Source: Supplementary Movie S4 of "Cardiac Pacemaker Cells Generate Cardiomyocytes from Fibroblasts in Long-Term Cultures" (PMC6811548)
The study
The authors isolate sinoatrial node cells (the heart's pacemaker cells) from adult guinea pigs, culture them at low density for weeks, and examine the cell clusters that appear in these cultures, using calcium imaging, electrical recording, drugs and marker staining.

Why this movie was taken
It belongs to the functional description of the clusters. Cells were loaded with the calcium dye Fluo-4 AM (green, brighter when free intracellular calcium rises), washed into normal Tyrode solution with probenecid, and filmed on an inverted fluorescence microscope (excitation 450-490 nm, emission above 520 nm) with a video recorder. The matching figure used cultures about 3 weeks old; the age for this movie is not separately stated. Single panel, one colour, no labels. Frame interval, playback speed and scale are not given. The caption gives only the movie number; the content is inferred from the text, which cites Movies S4 and S5 together without saying how they differ.

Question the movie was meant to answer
Does intracellular calcium change over time in these cells, and how does its behaviour compare between cells across the field?

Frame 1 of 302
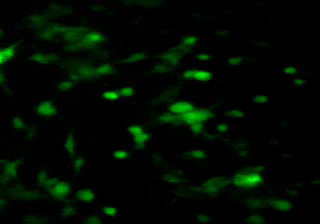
The culture holds cells grown out from guinea pig sinoatrial node: compact rounded cells, alone, in pairs or in small heaps, among spindle-shaped and spread cells with tapering processes. Morphology alone cannot say which are pacemaker myocytes and which are fibroblast-like or other cells, since both come out of nodal tissue.

In native pacemaker cells, HCN current and calcium released from the sarcoplasmic reticulum through ryanodine receptors, with sodium-calcium exchange turning that release into inward current, drive the membrane to threshold. L-type channels then admit calcium, and SERCA and the exchanger clear it before the next beat. Gap junctions let neighbours fire together. Fluo-4 reports the free calcium in this cycle, so the recording asks whether weeks-old cells still cycle calcium, and whether they do so in step or each on its own.

At this instant Fluo-4 is bright in several rounded cells and in the heaped groups, and faint in many spread cells. That could mean calcium is higher there, but thicker cells also hold more dye in the light path, and loading varies, so one frame cannot separate resting level from a transient. Touching cells often differ in brightness, as in the central pairs; only changes over time will show whether they are coupled.

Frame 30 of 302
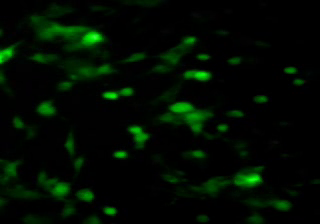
One cell or coupled group in the loose patch at upper left releases or admits calcium while nearly all its neighbours stay at rest. Fluo-4 holds steady there through frame 25, then by frame 30 it has jumped in the rounded body and in the long strap beside it. Both parts rise within the same few frames, so they are either one cell with an extended process or cells joined closely enough to share the signal, probably through gap junctions. The nearby pair and the single rounded cells do not follow.

In the central heap, the spread cell below the bright oval one fades over roughly the first 15 frames while the oval cell barely changes. That looks like the tail of a transient, with SERCA and the exchanger presumably clearing calcium, so part of its brightness in frame 1 was activity, not just thickness.

Two sites out of phase argue against one field-wide rhythm so far. An abrupt rise suits an action potential with ryanodine-receptor release, but IP3-driven release in a non-myocyte remains possible.

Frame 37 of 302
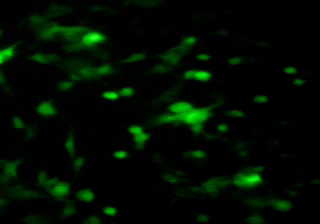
The spread cell in the central heap fires a calcium transient, its second sign of activity. Its Fluo-4 signal is flat through frame 35, then climbs across frames 36 and 37 in the body and both tapering arms, which show up because calcium rises in them, not because they grow. This supports reading the early fade as the tail of a previous transient, so the cell probably cycles repeatedly, though one repeat does not establish a rhythm. Body and arms rise almost together, as expected if a membrane action potential triggers release throughout the cell, but a fast internal wave could look the same here.

The oval cell lying against it stays level, so contact or overlap has not brought it into the response; it may be uncoupled or inexcitable.

The upper-left rounded body peaks around frames 32 to 33 and is dimming by 37, as calcium is cleared more slowly than it rose. Cells between the two sites stay quiet, which favours separate oscillators over a spreading wave.

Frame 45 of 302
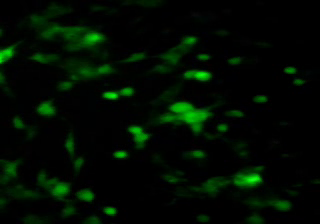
Both active cells are now clearing calcium, and no new cell fires. In the central spread cell the Fluo-4 signal reaches its top by about frame 38, holds there to about 40, then falls, with roughly half of the rise gone by 45. The rise took about two frames and the fall is still unfinished after five, the shape expected when release channels open briefly and slower pumps restore the resting level. SERCA and sodium-calcium exchange probably do most of this, though dye buffering can stretch the tail. The arms sink from view first, but they have lost about the same fraction of their rise as the body, so they vanish because they are thin and not because they clear faster.

The upper-left body continues the decline it began earlier, and its strap dims somewhat ahead of it. The two rose together, so a faster fall in the strap could mean quicker removal in a thin part of one cell, or two cells that share a trigger. The oval cell and the scattered rounded cells hold level. Whether the upper-left unit leads the central cell by the same delay next time will help separate weak coupling from independent rhythms.

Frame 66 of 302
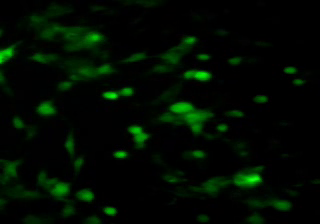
The two active cells finish clearing calcium and settle into a quiet interval between transients; no other cell fires clearly. In the central spread cell, the Fluo-4 signal drops most between frames 45 and about 55, then flattens, leaving the body dimmer than the oval cell against it. A fall that slows as it approaches rest suits removal by SERCA and sodium-calcium exchange, whose net removal weakens as free calcium falls, though dye kinetics could add to the slow tail. The upper-left body and its strap also sink to a low level and stay there.

The oval cell keeps its brightness throughout, so that probably reflects thickness, dye load or a steady calcium level rather than a slow transient.

The central cell has now gone nearly 30 frames since its peak without refiring. If it is a pacemaker, slow diastolic depolarisation could be under way, but Fluo-4 does not report voltage, and no build-up of calcium is visible.

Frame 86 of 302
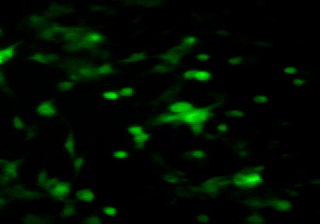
The central spread cell fires again, its third sign of activity, so it is cycling calcium repeatedly. Fluo-4 stays flat through frame 83, then by frame 86 it has jumped in the body and both tapering arms. The onset comes about 49 frames after the last one, which makes spontaneous pacemaking plausible, but one full interval cannot show regularity. No calcium ramp precedes the rise. That fits a threshold event, probably an action potential triggering sarcoplasmic reticulum release, though small local releases near the membrane would be missed at this resolution.

The upper-left unit, which rose several frames ahead of this cell last time, stays at rest. The earlier lead was therefore not a fixed one-to-one drive, and independent oscillators with different intervals now look more likely. The oval cell again holds level, as does the small lobe beneath the firing body, which may be a separate, unresponsive cell.

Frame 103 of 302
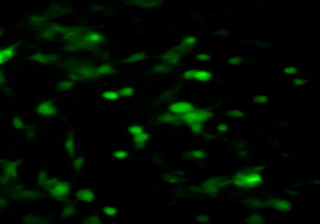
A third cell now releases calcium, while the central spread cell completes its own transient. The newcomer is a faint, flat cell cut off by the upper edge of the field. Its Fluo-4 signal starts up near frame 93, roughly doubles to a peak around 98 and is falling by 103. It takes about five frames to rise, against about two in the central cell. That could reflect a travelling internal wave or a release less tightly triggered by the membrane; its end farther from the upper-left unit seems to brighten first, but the onset there is too coarsely recorded to be sure.

The central cell peaks around frame 88, is already falling by 92, and by 103 its body is dimmer than the oval cell against it. Last time, too, most of the fall came within about 17 frames of the peak, which suggests that the sarcoplasmic reticulum refills between events and that the same removal, probably SERCA plus sodium-calcium exchange, ends each one.

The upper-left unit stays at rest through both transients, more than 70 frames after its own onset, so it is slower, irregular or has stopped. The oval cell, the small lobe and the scattered rounded cells show no transient.

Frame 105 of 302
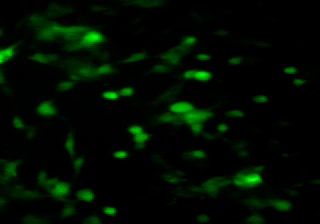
The upper-left unit fires again, so it had not stopped; it cycles more slowly than the central cell. Fluo-4 in the rounded body is at most slightly up at frame 104, then jumps by 105 in the body and along the strap. A second near-simultaneous rise strengthens the view that these parts are one cell or a tightly coupled group. Any head start in the body is too small to tell a very fast internal wave from an action potential triggering release throughout.

The unit's onsets lie about 75 to 80 frames apart, against about 49 for the central cell. It led that cell last time; now it fires about 20 frames after it, while the central cell is still near the end of its decline. The changed order and unequal intervals favour two independent oscillators, probably with their own membrane and calcium clocks, though two events here cannot establish regularity. The elongated cells just below stay level, so close proximity does not recruit them.

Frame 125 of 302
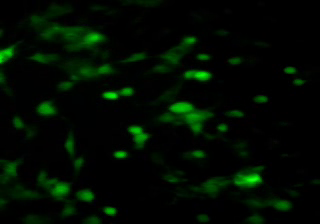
The upper-left unit completes its second release and spends the rest of the interval clearing calcium. Fluo-4 climbs to a peak about three frames after onset, near frame 107 to 108, then falls, first quickly and then more slowly towards 125. The centre of the body reaches saturation at the peak, so its true amplitude is uncertain. The repeated course suggests that the store refilled during the long pause.

The two parts recover differently: at frame 112 the body is still well above its level at 105, while the strap has already fallen back to about its own level at 105. The body's less bright flank, which does not saturate, also lags the strap by about four frames at half recovery, so neither thinness nor saturation explains the difference. The strap may clear faster through its larger membrane area per volume, the body may include a slower nuclear signal, or they may be two coupled cells.

The cell at the upper edge finishes clearing calcium by roughly frame 115. It fired about ten frames before the unit, but one such sequence does not show that it triggered the unit. The central cell stays low and has not refired, and the unit's nearest neighbours hold level.

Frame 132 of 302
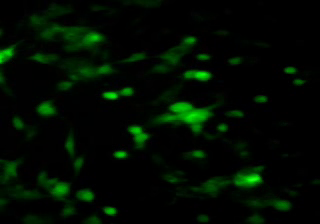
The central spread cell fires again, and two measured intervals now make a fairly regular rhythm likely. Fluo-4 holds near its resting level through frame 130, is slightly up in the body at 131, then jumps by 132 in the body and both tapering arms. This onset comes about 46 frames after the last, against about 49 before. Intrinsic pacemaking fits best, probably with each cycle timed by store refilling and slow depolarisation, though without voltage a calcium oscillator alone remains possible.

The cell at the upper edge and then the upper-left unit both discharged during this cycle, the unit near its middle, yet neither visibly triggered the central cell. The cycle was about three frames shorter than the previous one. That could be ordinary beat-to-beat variation or a slight advance by a weakly coupled neighbour, and two intervals cannot separate these. Strong electrical coupling is unlikely, because it should have triggered or clearly shifted the beat.

The oval cell and small lobe show no transient of their own despite touching or overlapping the firing cell.

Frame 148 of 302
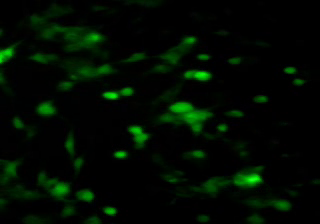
The central spread cell completes another release and clears the calcium, with nothing else firing. Fluo-4 in its body peaks around frame 134, is already falling by 137, drops most by about 143 and then slows; by 148 the body is dimmer than the oval cell and the far arm is almost lost. The previous transient took much the same course, though this peak is roughly 15% lower, so the release may vary a little from beat to beat while removal keeps its pace.

About three quarters of the clearance takes a third of the cell's cycle of some 46 to 49 frames. Removal of bulk calcium alone therefore probably does not set the interval; slower steps, such as store refilling, recovery of the ryanodine receptors and diastolic depolarisation, may time the rest.

The upper-left unit stays at rest. If both sites keep their earlier intervals, their next firings could fall close together around frame 180, which would not by itself show coupling.

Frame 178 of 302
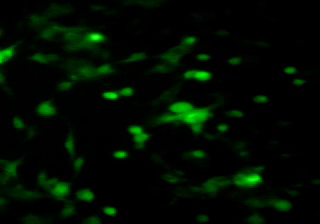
The central spread cell and the upper-left unit become active within a few frames of each other, the near-coincidence that their unequal intervals predicted. Fluo-4 is at rest in both at frame 173. The rounded core of the unit begins a slow climb at about 175, before anything changes in the central cell. The central cell then jumps in its body and both arms across 177 and 178, while the core is still only about half-way up and the strap beside it remains at rest. So the unit's earliest calcium rise precedes the central beat, but its full discharge has not yet happened.

The central cell's interval is 46 frames, the same as the last, so its rhythm is unchanged by whatever the unit is doing. Chance alignment of independent oscillators remains the simplest reading, since cells between them stay level. If they are independent, they should drift apart again next cycle.

The slow rise confined to the core differs from the unit's two earlier discharges, when body and strap rose together within about two frames. It looks like local release that has not yet engaged the rest of the unit, or one cell active ahead of its neighbour.

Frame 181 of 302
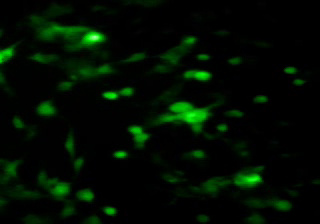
The upper-left unit now recruits its slower parts, so this release is clearly staggered. Fluo-4 in the rounded core, already climbing at 178, keeps rising through 180, while the strap is only slightly up; by 181 the strap and the body's lower flank have jumped. The strap rises steeply, within about two frames, whereas the core took about five. A calcium wave or local release in the core could have preceded an action potential across one cell, or one cell could have driven its neighbour after a delay through gap junctions. In isolated guinea pig nodal cells, local releases late in diastole activate sodium-calcium exchange and help drive depolarisation (PMC5612473), but those are small and lie beneath the membrane, so this large core signal may be something else.

Timed from the strap, the full discharge comes about 76 frames after the last, close to the unit's earlier interval of about 75.

The central spread cell fired about three frames before that full discharge and now stays near its peak, its far arm clearer. The core had already started upward before the central beat, so that beat did not start the unit's activity. Cells between the two sites remain level, and the near-coincidence still does not demonstrate coupling.

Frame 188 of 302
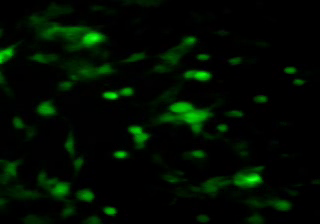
Both active sites are now clearing calcium, each on its own schedule. The central spread cell, which fired first, is further along: its Fluo-4 signal falls steadily from about frame 182, and by 188 about half of the rise is gone in the body and slightly more in the far arm. The upper-left body peaks at about 183 and has lost only about a quarter of its apparent rise by 188, while its strap, which rose last, has already lost nearly half. In both sites, release has evidently given way to net removal, probably by SERCA and sodium-calcium exchange.

The staggered start of the upper-left discharge has not visibly prolonged or split its recovery: no second rise follows. The early core signal therefore seems to have merged into one full release, though saturation near the peak could hide a small step.

The cells between the sites remain level even with both sites releasing calcium within a few frames of each other, so there is still no sign of a spreading wave. Their next firings will show whether the near-coincidence was chance.

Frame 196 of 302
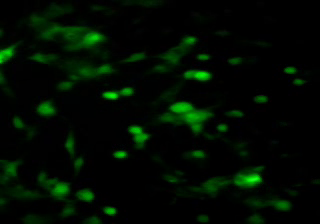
Both active sites keep clearing calcium towards rest, and no other cell fires. In the central spread cell the Fluo-4 signal falls from about half of its rise at frame 188 to about a fifth at 196. Its body is now clearly dimmer than the oval cell and its arms are thin and faint, so it is entering the slow tail of the fall, as after its earlier beats. The upper-left body falls further over the same frames, its bright core shrinking and dimming, as expected from its later full discharge. Its strap fades less because most of its signal had already gone.

That each site recovers on its own delayed schedule, without a second rise, suggests that clearance, probably by SERCA and sodium-calcium exchange, is set within each unit. It says little about electrical coupling, which would act mainly on when they fire.

The test is now the next beat: at its earlier intervals the central cell should refire around frames 223 to 227, and if the two are independent, the upper-left unit should stay silent then.

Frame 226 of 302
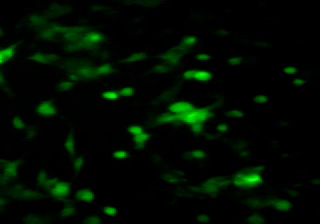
The central spread cell fires on schedule while the upper-left unit stays at rest, so the two drift apart after their near-coincidence, as independent oscillators should. Fluo-4 in the central cell sits flat and low through frame 224, starts up at 225 and has jumped by 226 in the body and both tapering arms. The onset falls about 48 frames after the last. The four intervals since frame 36 run from 46 to 49 and average about 47, so the rhythm is fairly stable.

The upper-left unit settles near its resting level over roughly frames 204 to 215 and shows no second rise, so the central cell's beat does not recruit it promptly. Strong coupling is now unlikely, though a weak influence could remain. Its usual interval of about 75 frames would put its next discharge near 255.

The central cell shows no visible calcium ramp before firing, unlike the slow core-first rise in the upper-left unit, again suggesting a threshold event. The oval cell against it shows no transient of its own, and the cells between the sites stay level.

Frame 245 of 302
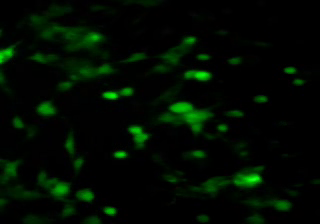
The central spread cell tops out and clears calcium on much the same course as its earlier beats, while the upper-left unit stays at rest throughout. In the central cell, Fluo-4 is highest near frames 228 to 229, about three frames after onset, when both arms reach their fullest visible extent. The signal then drops quickly: the body is no brighter than the oval cell by about 235, dimmer by 239, and fades only slowly to 245, with the far arm almost lost.

Five consecutive transients now have similar shape. Their peaks vary by less than a tenth around the mean rise, with no downward trend, so the store probably refills adequately in each cycle and removal by SERCA and the exchanger stays effective. Near-saturation of the brightest part could hide small changes in peak height.

The unit has ignored this entire beat, and the oval cell and small lobe show no transient of their own, consistent with local, independent cycling.

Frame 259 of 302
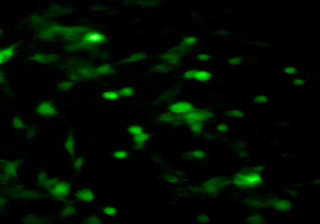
The upper-left unit discharges for the fourth time, within the window its earlier interval predicted, and again its core leads. Fluo-4 in the rounded body is at rest through frame 254, starts up in the core at about 255 and is half-way up by 257, while the strap is still at rest; by 259 the strap and lower flank have risen too and the core is close to saturation. Timed from the strap, this discharge comes about 79 frames after the last, against about 75 and 76 before, so the unit looks like a slow but fairly regular oscillator.

A second core-first start makes the core the probable initiation site. The core now leads by about two frames, whereas body and strap rose together in the first two discharges, so the delay may have lengthened during the recording. Local release there could bring the membrane to threshold through sodium-calcium exchange, or a core cell could drive its neighbour across gap junctions with a delay; Fluo-4 alone cannot decide.

The central spread cell stays on its slow tail and does not refire, about 34 frames after its own onset. Having nearly coincided one cycle ago, the two are now well apart, which strengthens the case for independent rhythms. The unit's neighbours stay level.

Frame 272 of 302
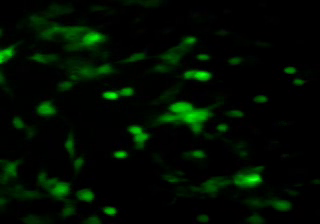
The central spread cell fires again on time, even though the upper-left unit discharged late in its cycle. Fluo-4 in the central cell stays low and flat through frame 270, then by 272 has jumped in the body and both tapering arms. This onset falls about 45 to 50 frames after the last, and the five intervals since frames 36 to 37 average 47.

The unit's discharge at 257 to 259 came roughly two thirds of the way through that interval. A pacemaker then should be nearing threshold, so a depolarising current from a coupled neighbour should readily bring its beat forward. No such advance is visible, nor was there a clear one after the earlier discharge at frame 105, so any electrical link is probably weak or absent.

The unit peaks near frame 261 and has been clearing calcium since; its core is well below peak by 272 and the strap is fading. The oval cell, small lobe and cells between the sites stay level.

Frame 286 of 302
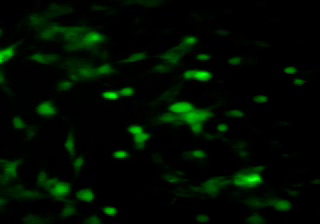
The central spread cell passes its peak and clears calcium for the sixth time on a similar course, while the upper-left unit sinks towards rest. Fluo-4 in the central cell is highest around frame 274, with both arms filled. It is falling by 277 to 279, and by 286 the body is dimmer than the oval cell against it and the far arm is almost lost. Release and removal therefore remain repeatable, with no obvious run-down over the recording.

The unit's decline continues through this beat without a second rise. That is weaker evidence against coupling than its earlier silences, because so soon after its own discharge its release channels and membrane were probably still partly refractory.

The oval cell, small lobe and cells between the sites again stay level. They could be non-excitable cells or quiescent myocytes; spontaneous activity alone cannot tell. At their usual intervals, neither oscillator should fire again before the recording ends.

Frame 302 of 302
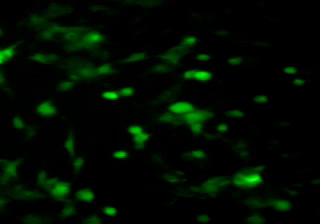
The central spread cell drains the last of its calcium and the recording ends in a shared quiet interval, with neither oscillator refiring, as their usual intervals predicted. Fluo-4 in the central cell slips slightly until about frame 294, then nearly levels off below the oval cell, its arms faint. The upper-left unit fades slightly to a low level.

Across the movie, the central cell fired six times about 47 frames apart and the unit four times about 77 apart, with changing order and no consistent effect on each other's timing. A third cell, at the upper edge of the field, fired once near frame 95 and never again, so it is much slower, irregular or driven by something else. Calcium therefore cycles repeatedly in two places, each probably on its own clock, and rises sporadically in a third, while most cells show no transient. Weak coupling is not excluded, and without a frame interval the rates cannot be compared with a heartbeat.

Whether these are pacemaker myocytes using HCN current and ryanodine-receptor release needs voltage recording, drugs and marker staining. The steady cells could be quiescent myocytes, non-myocytes or poorly responsive cells; freshly isolated guinea pig nodal cells include dormant ones that fire only after adrenergic stimulation (PMC8063038).

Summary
The culture contains two repeating calcium oscillators, and one cell that fires once, among cells that show no clear transient. A spread cell in the central heap fires near frames 36, 85, 131, 177, 225 and 272, at intervals of 46 to 49 frames. Its fade from frame 1 fits the tail of an earlier beat. Fluo-4 rises within two or three frames through the body and both arms, peaks about three frames after onset, and mostly falls back within a third of the cycle.

A rounded body with an adjoining strap, at upper left, discharges fully near frames 29, 105, 180 and 259, at intervals of 75 to 79 frames. The two sites nearly coincide around 178, then drift apart. A third cell, cut off by the upper edge of the field, fires once: its signal starts up near 93, peaks around 98 and is close to rest by about 115.

Rapid release followed by slower removal suits an action potential or calcium wave opening ryanodine receptors, with SERCA and sodium-calcium exchange restoring rest. Similar successive transients suggest that stores refill each cycle. These mechanisms come from work on native pacemaker cells; the movie shows only calcium.

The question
Intracellular calcium does change over time, clearly and repeatedly, in the two active units, and once in the third cell. Behaviour differs across the field: the central cell cycles at about 47 frames, the upper-left unit at about 77, the third cell does not repeat within 300 frames, and most other cells stay level. Frames 86 and 226 show the central cell firing while the unit rests; frames 105 and 259 show the unit firing while the central cell does not. Their near-coincidence at 178–181 dissolves by 226, which favours independent rhythms over field-wide synchrony. The companion Movie S5 also shows several cells with differing intervals, but two adjoining regions there fire in step.

The movie answers both parts clearly for visible transients, but only partly for coupling and cell identity. It lacks a time scale, voltage and markers, and small or near-saturated changes could be missed.

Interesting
The upper-left unit's core led its strap by about two frames in the third and fourth discharges, but rose with it in the first two. Local release may trigger the full discharge, or one cell may drive another with a delay. I am fairly sure of the order, unsure of the cause. Fast confocal line scans, membrane staining, and ryanodine or gap-junction blockers would help.

A small cell just beyond the central cell's far arm shifts slightly towards it in five of its six beats, with no calcium change of its own, and does not shift when the upper-left unit fires alone. The central cell probably contracts and tugs on it, which would favour a myocyte. The shift is smaller than one picture element, so I am only moderately sure. Phase-contrast imaging at higher magnification, and a contraction blocker such as blebbistatin, would test it.

The oval cell shows no transient through any beat of the spread cell against it; a faint brightening of its rim then is better explained by overlap, glow or movement. It may be uncoupled or inexcitable. Connexin-43/45 and HCN4 staining, dye transfer, and field stimulation or caffeine would test it.

The unit's discharge about 70% through the central cell's cycle (frames 257–259) did not visibly advance the next beat, nor did the one at 105: both cycles lasted 46 frames, like a cycle without such a mid-cycle discharge. Coupling is probably weak or absent, moderately sure from few events. Paired patch recording and timed stimulation at different phases would measure it.

